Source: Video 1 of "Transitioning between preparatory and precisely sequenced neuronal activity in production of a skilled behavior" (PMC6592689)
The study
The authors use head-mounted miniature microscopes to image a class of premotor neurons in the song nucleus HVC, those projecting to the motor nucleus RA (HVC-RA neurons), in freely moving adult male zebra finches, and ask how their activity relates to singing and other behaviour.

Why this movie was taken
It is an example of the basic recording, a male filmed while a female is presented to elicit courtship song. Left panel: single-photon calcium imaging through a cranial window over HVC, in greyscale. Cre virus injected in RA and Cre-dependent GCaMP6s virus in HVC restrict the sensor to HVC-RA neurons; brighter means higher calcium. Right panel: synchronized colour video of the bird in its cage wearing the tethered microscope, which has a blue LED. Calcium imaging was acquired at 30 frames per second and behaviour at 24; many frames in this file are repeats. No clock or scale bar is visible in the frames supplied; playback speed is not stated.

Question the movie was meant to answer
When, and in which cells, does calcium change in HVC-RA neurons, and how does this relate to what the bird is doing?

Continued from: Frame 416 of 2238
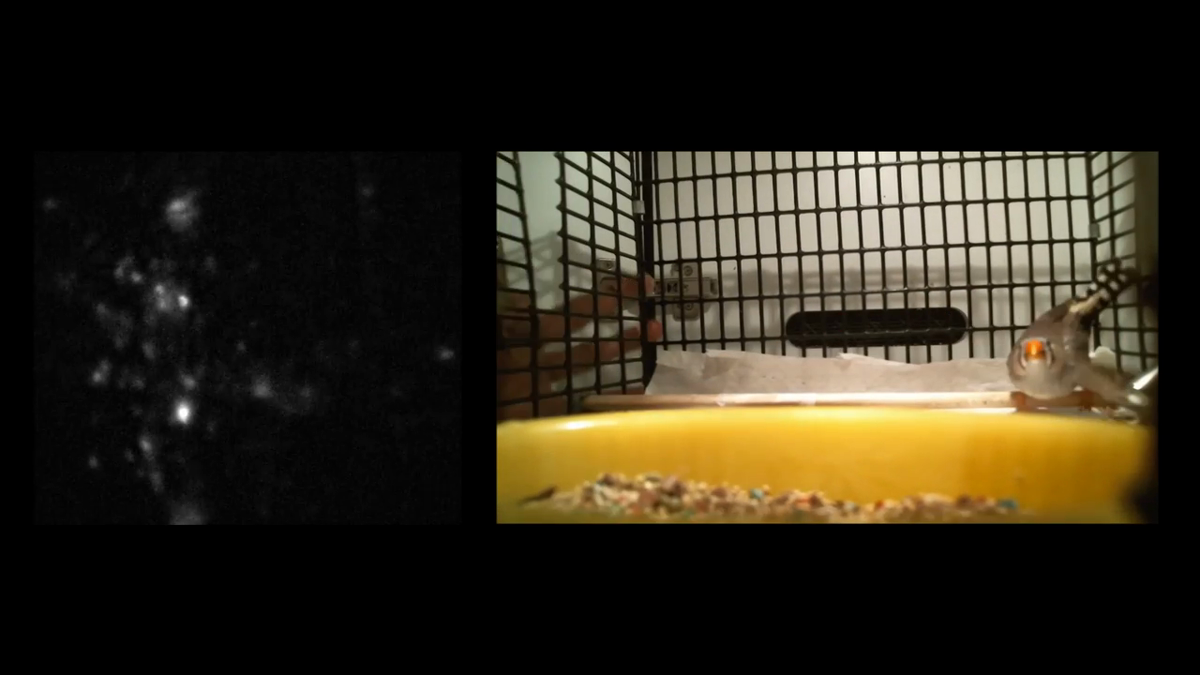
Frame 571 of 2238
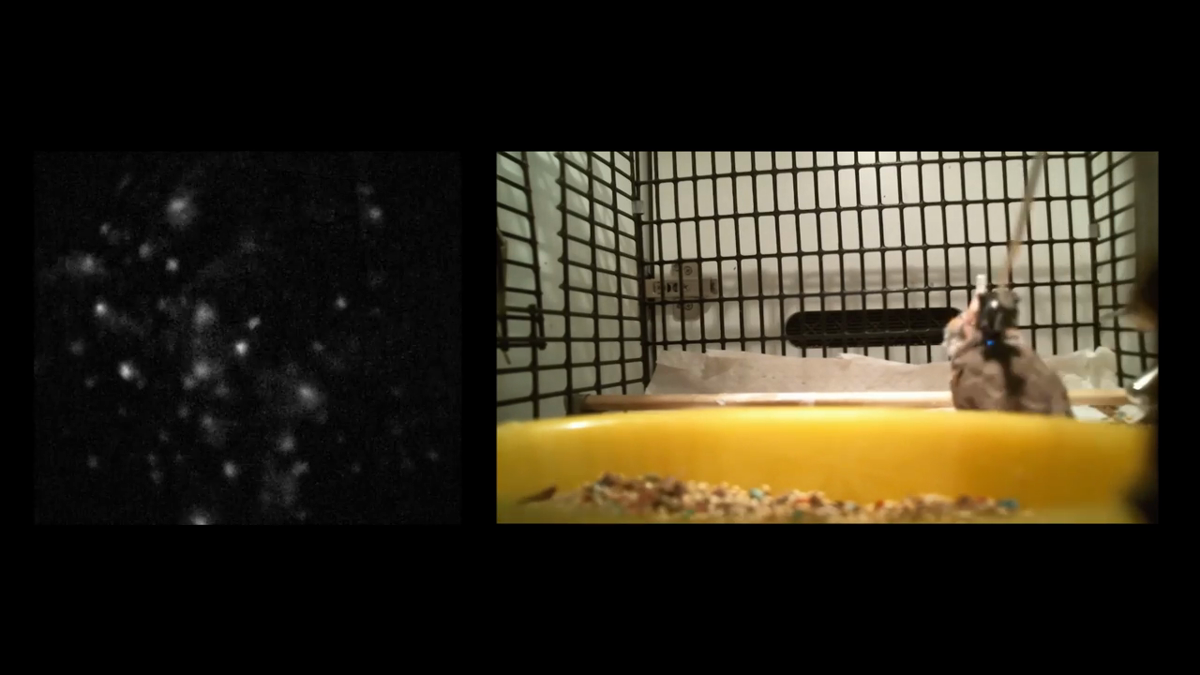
HVC-RA recruitment now passes from one set of cells to another and settles into a repeating cycle while the male faces the female at close range. The dense cluster peaks first, with several somata and one low in the field flaring together. Those cells then dim as a lateral soma and a more scattered population light up, extending well beyond the cluster. Somata keep their positions, so this is turnover of active cells rather than tissue displacement.

Many of the scattered cells then flash again and again, about every 25 frames, through roughly four cycles. Each tends to peak at its own point in the cycle: far-side somata and one in the halo region come early, one deep in the cluster follows, and others later. In singing zebra finches HVC-RA neurons burst at fixed places in the motif [PMC11614668], and males string several motifs together after introductory notes [PMC12247668]. Repeats of one motif are therefore the likeliest explanation. If playback is near 30 frames per second, a cycle lasts about 0.85 s, a plausible motif length. The earlier clustered phase then precedes song, as preparation, introductory notes or calls.

The male, recognisable by his cheek patch and orange beak, turns toward her while she stands tall. He ends farther into the cage with his back turned and the female out of clear view. Facing her fits directed courtship. Without sound, song remains an inference.

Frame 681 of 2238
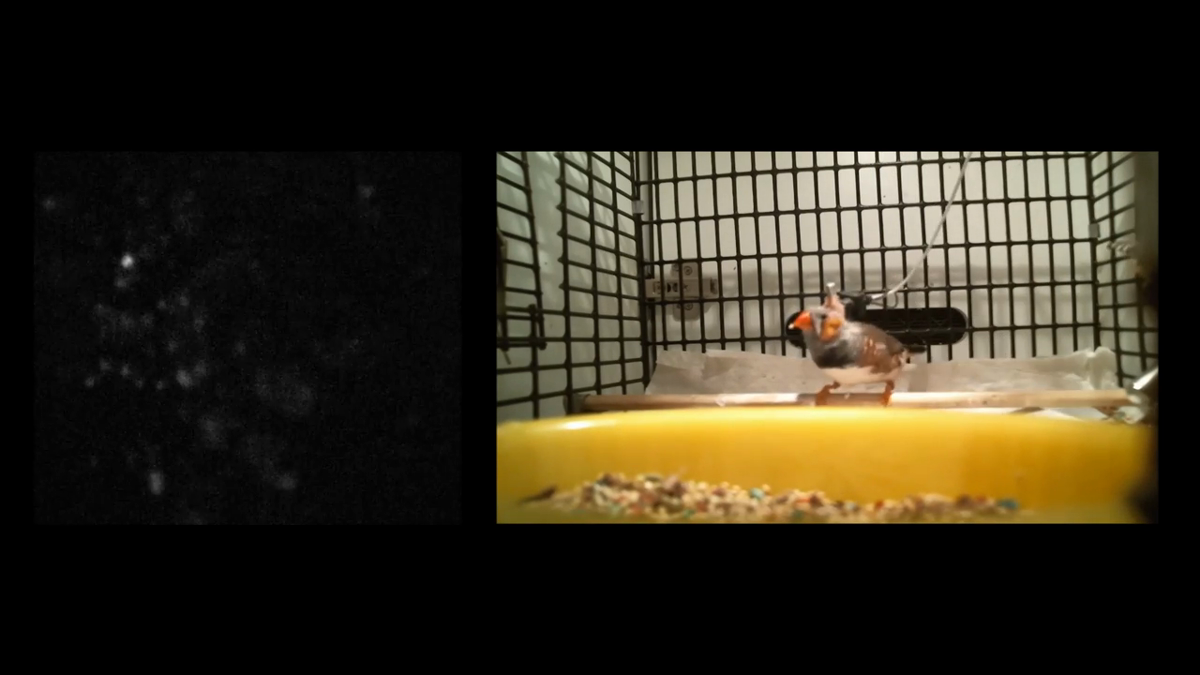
HVC-RA activity completes its last cycle, hands over to another clustered set, then subsides. The scattered population flashes once more with some turnover, including a soma that flares toward the lateral side. The rhythm then stops, and within about 20 frames somata in the dense cluster brighten instead, including a tight upper group and a row lower down. This clustered set then dims in place to near baseline, leaving one upper soma clearly lit. The gradual decline fits slow GCaMP6s decay once firing stops.

The cluster therefore lights up on both sides of the rhythmic phase, and most of the cells that rise now were also raised before it. The emphasis differs: several of the strongest early cells barely return, while the upper soma, weak earlier, becomes one of the brightest. If the rhythm was song, some HVC-RA neurons are active before and after it rather than within its repeats, so my reading of clustered activity as only introductory or preparatory was too narrow.

The male turns, stands upright, then pivots repeatedly with his body low as calcium falls, so this vigorous movement does not sustain the activity. He ends standing on the perch with the female out of view. This probably marks the end of a courtship bout, though without sound the ending cannot be timed exactly.

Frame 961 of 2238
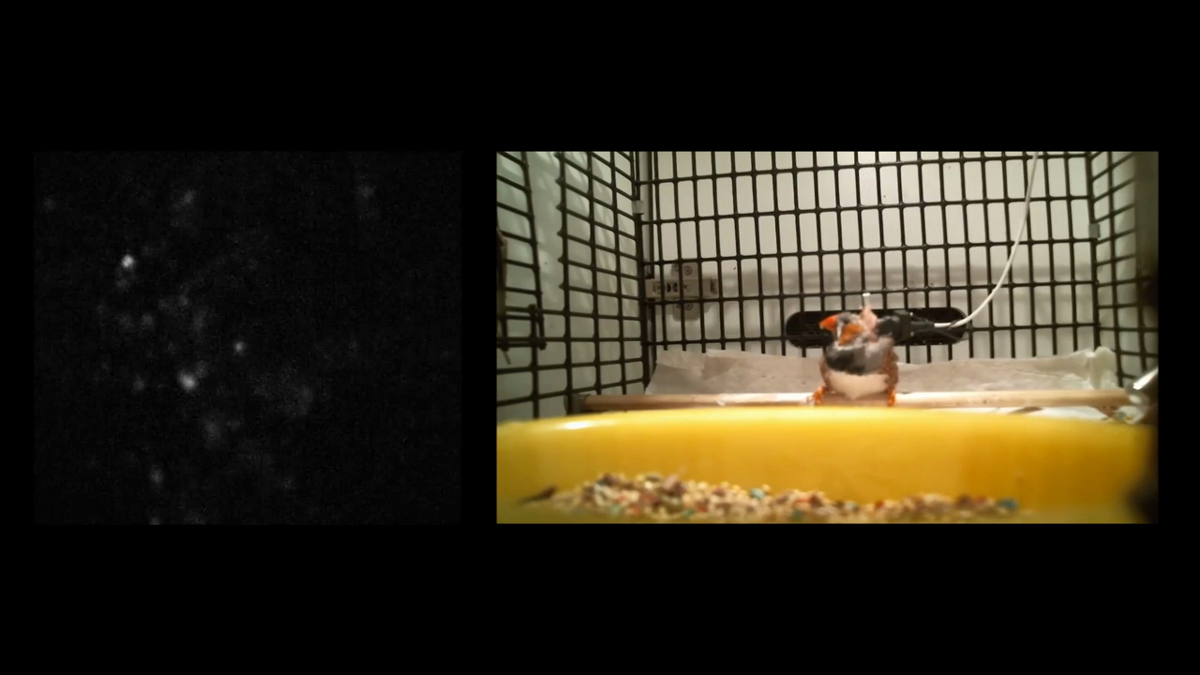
The HVC-RA population stays largely quiet after the bout-like activity, with single cells rising separately. A soma low in the field dims gradually, as residual calcium would. A soma at the lower margin flares alone and then fades, a plausible isolated transient. Low in the cluster, one of the somata recruited as the bout ended flares several times. By the end it brightens along with another soma beside the dense cluster. Neither the clustered nor the scattered, rhythmic pattern returns.

The upper soma stays lit throughout, with fluctuations. It was near baseline before the bout and lit up only as the rhythm stopped, so strong sensor expression alone cannot explain it. It is probably firing repeatedly long after its neighbours have fallen silent, although calcium that is slow to clear in this one cell is also possible.

The male stays on the perch, turns toward the camera, swings his head from side to side and settles lower, with the female out of view. Perching and looking around therefore recruit few cells visibly. This fits a pause in courtship and supports the earlier patterns being tied to something other than posture or head turning, probably song, though sound is still needed.

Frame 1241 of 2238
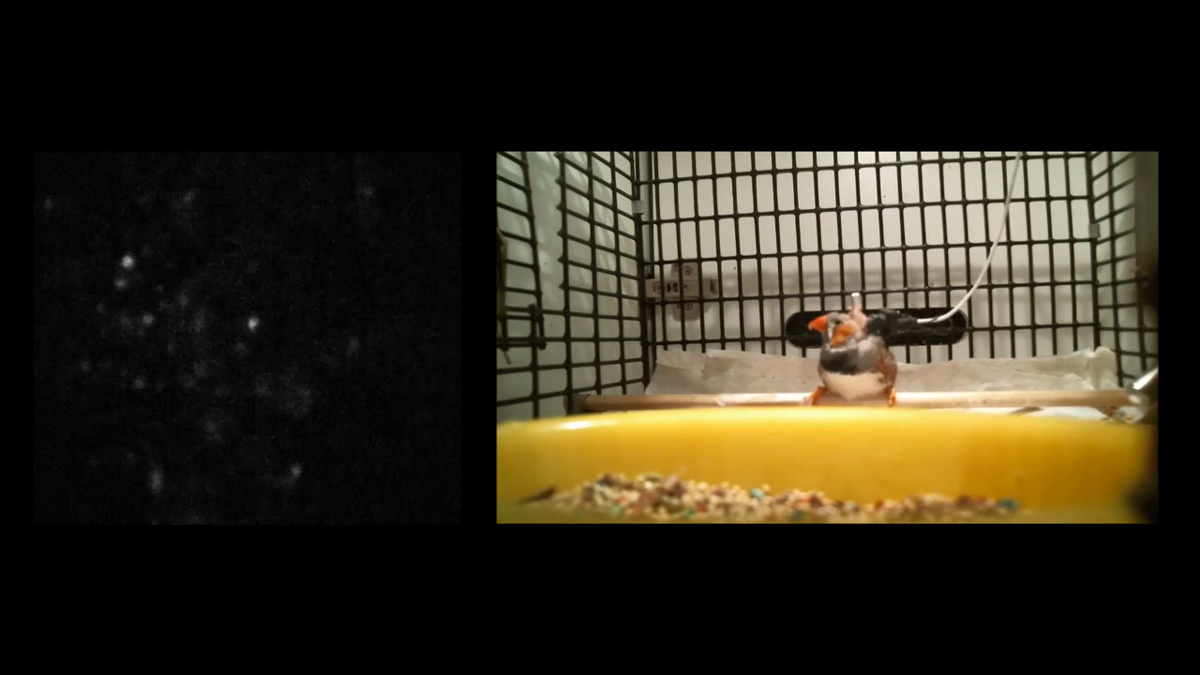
HVC-RA neurons briefly repeat part of the ensemble that fired as the female arrived, although no bout follows. The two somata lit at the start fade and one in the cluster rises and falls. Then, within a few frames, about ten somata flash together: the one below the cluster that flared first at her entry, a column low in the field and, a moment later, the soma beside the halo-like spot and one at the cluster's outer edge. They decay over tens of frames in fixed positions, as GCaMP6s would. The overlap with the entry ensemble is well above chance for this recording, so these cells probably form a recurring group. The scattered, rhythmic pattern does not return.

The male is still when the first of these cells brighten, then raises his head and turns to the camera, so movement alone is an unlikely trigger. His beak looks closed, which argues against a loud call. Hearing something, a soft call or an aborted start to song could explain it.

Afterwards single cells resume. A soma beside the dense cluster flares, fades and flares again at the end, without an obvious posture change the second time, and a different cluster soma brightens in between. The upper soma dims and recovers, supporting ongoing activity. The female remains out of view.

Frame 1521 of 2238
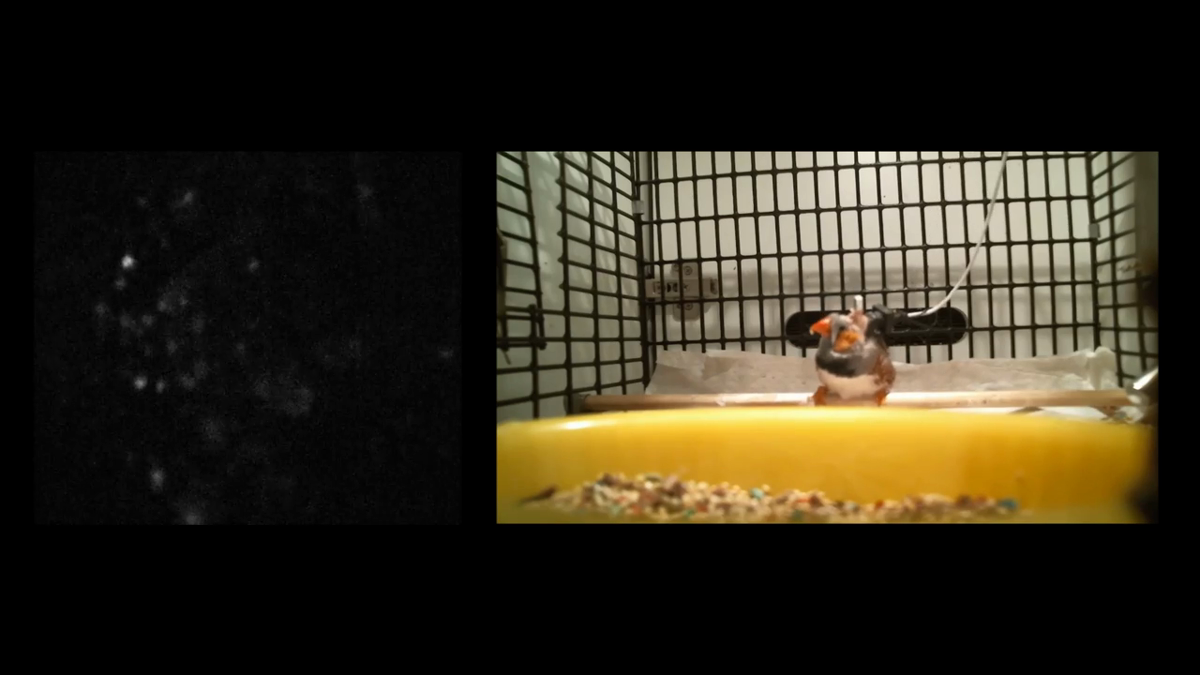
The entry ensemble of HVC-RA neurons fires once more, and then the cells rise in ones and twos while the male makes repeated, forceful body movements. The soma beside the dense cluster that flared at the start fades. As the male lifts his head slightly, the same low soma and its neighbours flash together, followed within a few frames by a very bright soma beside the halo-like spot and then one at the cluster's outer edge. The same lead and the same followers as in the previous event suggest a stereotyped order, though the response is smaller. His beak looks closed and no rhythmic pattern follows, so this is not a song bout. A soft call, an aborted start or a response to a sound are all possible.

The male twice swings round and bows until his beak reaches the perch, returning to nearly the same pose each time. This is probably beak wiping, which in zebra finches can accompany courtship or follow feeding, though the beak tip is hidden. One soma at the cluster's lower outer edge rises at the first bow and a brighter neighbour rises after it, staying lit through the second. Neither bow shows a shared rise, and the field dims slightly instead, which supports weak recruitment by non-vocal movement. The upper soma is bright in both bows and at the end, so its activity does not track posture.

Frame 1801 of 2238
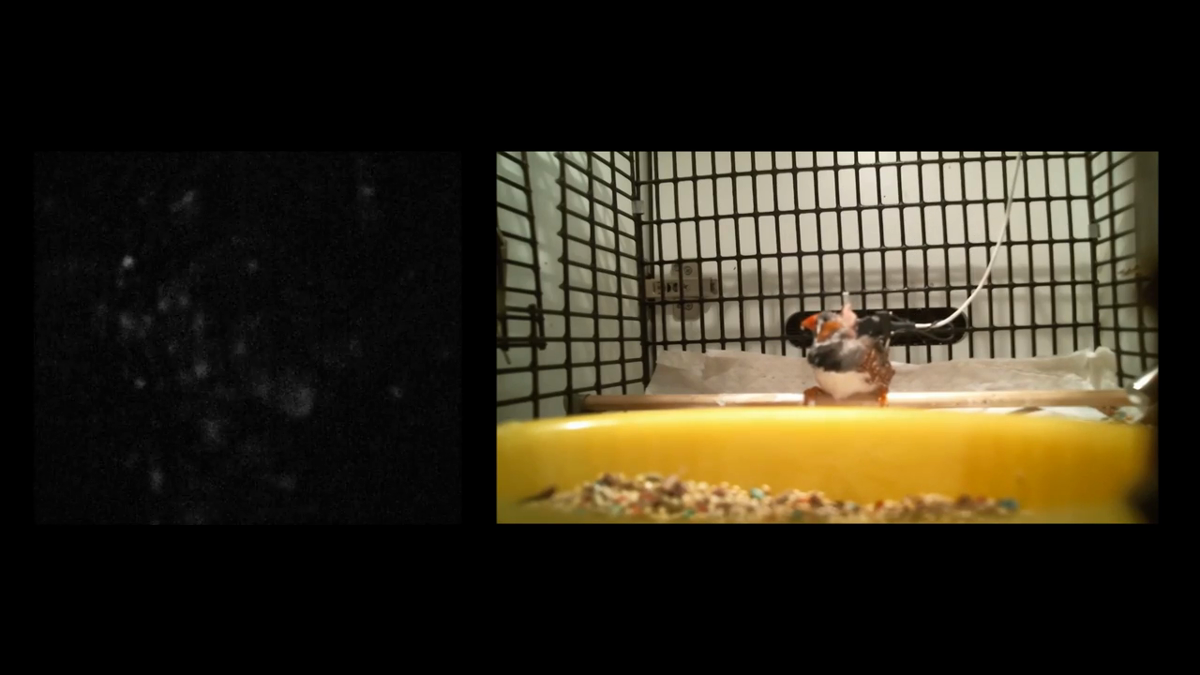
HVC-RA neurons continue to rise a few at a time as the male perches, with neither the shared ensemble nor the rhythmic pattern. The pair at the cluster's lower outer edge fades first, as expected once firing stops. A soma on the cluster's lower inner side then flares strongly while he sits still, accompanied by a smaller rise in the broad halo-like spot, and falls to half within about 16 frames. A different soma in the cluster flares as it fades. The halo and the first soma are slightly brighter together again at the end, but two coincidences do not show that the cells are coupled.

Between these rises the male bows again until his beak reaches the perch, then straightens and turns his head. The bow brings no shared response, and the field dims slightly. As he turns upright, a soma low in the field and then an isolated far-side soma flare. The strongest flare came during stillness, so isolated activity needs no overt movement. Calls or spontaneous firing could explain it. The soma near the upper margin of the field also brightens while he sits upright, before the bow. The female remains out of view.

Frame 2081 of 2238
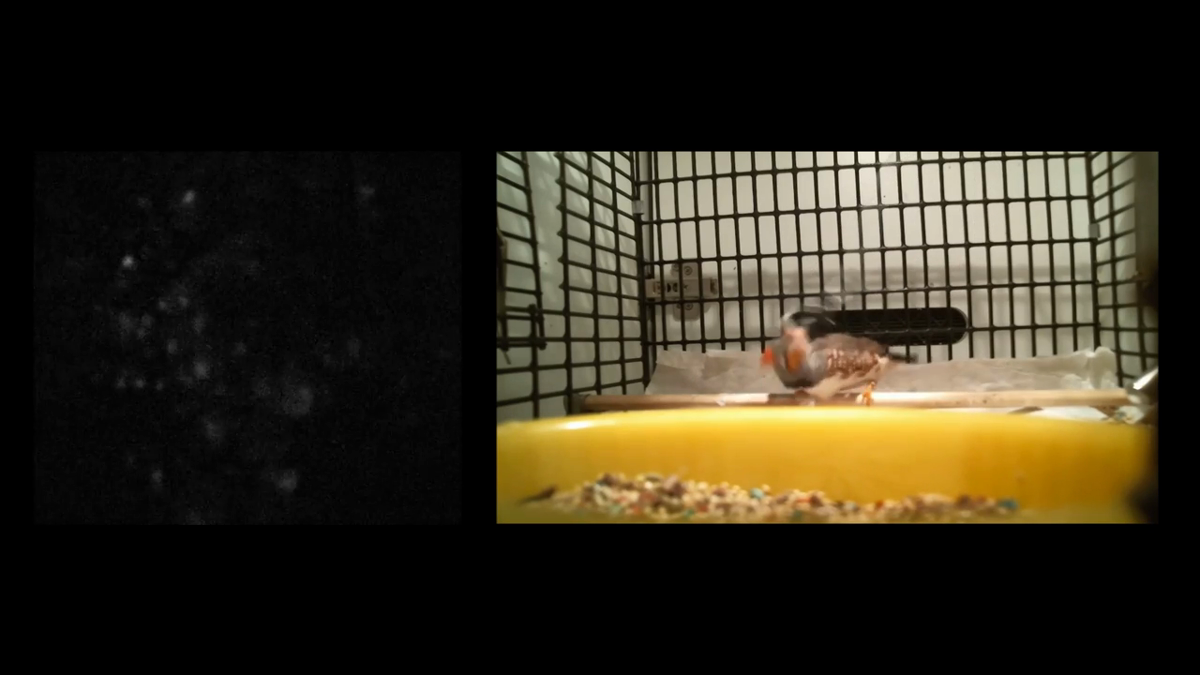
HVC-RA neurons fire one more brief shared event before the male bows again. Early on, while he sits nearly still with his beak closed, about nine somata rise together: the column low in the field first, then the soma beside the halo-like spot and one at the cluster's outer edge, with a far-side soma added. The membership again overlaps the entry ensemble, though the response is weaker. It needs no visible head turn, and no song-like rhythm follows. A soft call, a heard sound or spontaneous firing remain possible.

The upper soma dips at that time, is bright before the next bow and stays lit afterward. The soma near the upper margin of the field brightens with the bow, remains bright while he leans, fades when he sits upright, and begins to rise again just before he drops low. It had also brightened briefly while he was upright at the start, so it does not simply follow posture.

While he sits upright, the halo-like spot brightens and a soma at the cluster's lower outer edge then flares. The halo's earlier partner rises too, but mostly later, so coupling stays unproven.

He again brings his beak to the perch, and small particles seem to cling to its tip afterward, so cleaning after feeding is a plausible reason for the bow. The female remains out of view, and nothing indicates renewed courtship.

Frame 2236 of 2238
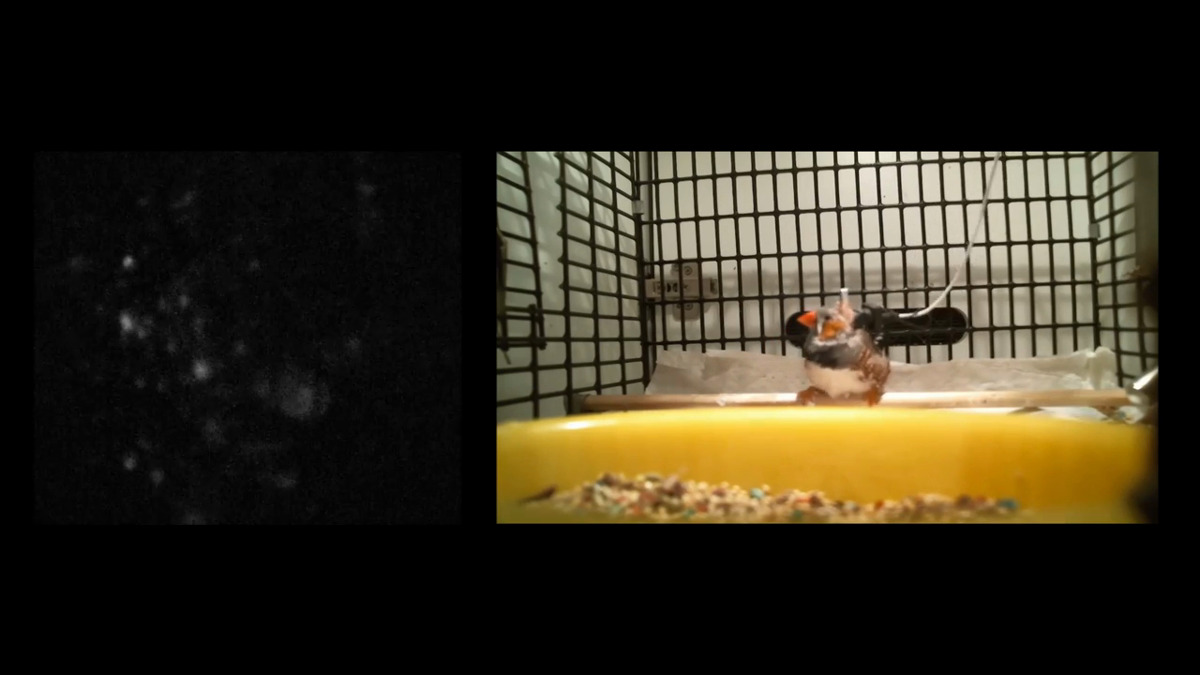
HVC-RA activity ends sparsely, with a few somata rising in and around the dense cluster while the male sits quietly. One soma at the cluster's outer edge brightens and stays raised as he turns his face and turns back, its close neighbour brightens more weakly, and a soma on the cluster's lower inner side joins at the very end. A soma low in the field rises at about the same time but then partly fades. Persistence through the head turn favours calcium over a focus shift. These are few cells, no more than in other quiet stretches of perching, and they are not the set that fired when the female arrived. No rhythmic pattern follows before the movie stops. Coincident spontaneous firing is enough to explain them, though calling cannot be excluded.

A far-side soma flares alone around the head turn, though a similar pose earlier brought no such flare.

The soma near the upper margin brightens again while he holds nearly the same upright pose, further evidence that it does not track posture. The upper soma is still lit, but dimmer than just after the bout. The female remains out of view.

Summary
HVC-RA neurons carry the song circuit's premotor output to RA. Other work shows that each typically fires one brief burst per motif, which GCaMP6s stretches into a slow flash. Playback speed is unstated, so times here are frame numbers.

From frames 1 to 276 the population stayed near baseline, apart from single-cell transients and a weak rise in a few cells around the male's leap from the dish (261–271), which began before take-off. A hand released the probable female (by 396), and a strong rise in about two dozen somata followed (by 416). By 571 this clustered phase had given way to scattered cells that flashed repeatedly, about every 25 frames. By 681 the rhythm had stopped, the cluster had brightened again and dimmed, and one upper soma stayed lit.

From 961 to 2236, cells rose singly or a few at a time while he perched, looked around and bowed. Three brief exceptions, near 1060, 1335 and 1827, each lit eight to ten somata that overlapped the entry ensemble. No rhythm followed any of them.

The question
The movie answers this partly. Calcium rose in many cells just after the female's release (416). It then passed from a dense cluster to scattered cells that cycled at fixed phases (by 571), and returned to the cluster before subsiding (by 681). The cycling is what repeated song motifs should produce, since HVC-RA neurons burst in a fixed order at fixed places in the motif [PMC11614668] and males string motifs together [PMC12247668]. If playback is near 30 frames per second, a cycle is about 0.85 s.

So the likeliest reading is activity before song, sequential activity during several motifs, then activity after it. The frames are silent, and song is inferred from the rhythm and from his facing her. The leap brought only a weak rise and the bows no shared response, so gross movement does not explain the main episode.

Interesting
1. Clustered activity flanks the rhythmic phase (416–681), and 13 of the 16 somata that rose after it had also been raised before it. Some HVC-RA neurons may serve preparation or bout ending rather than motif timing. I am fairly sure of the pattern and the overlap, less of the meaning. Test: align tracked cells to synchronized audio, including trials where the female appears but he does not sing.

2. Part of the entry ensemble fires again three times without a following rhythm (1241, 1521, 2081), led by cells low in the field, with the soma beside the halo soon after. His beak looks closed, and at least the first began before he moved. These could be aborted starts, soft calls or responses to sound. I am confident of the events and unsure of the cause. Test: record audio and respiration, and ask whether this group predicts song attempts.

3. The upper soma was dark before the bout, lit up as it ended and stayed raised, fading slowly, to the end (681–2236). This suggests a lasting change in that cell's firing or calcium handling, rather than strong labelling. I am sure of the change and unsure of the mechanism. Test: follow such cells across many bouts, with recordings of their spikes.

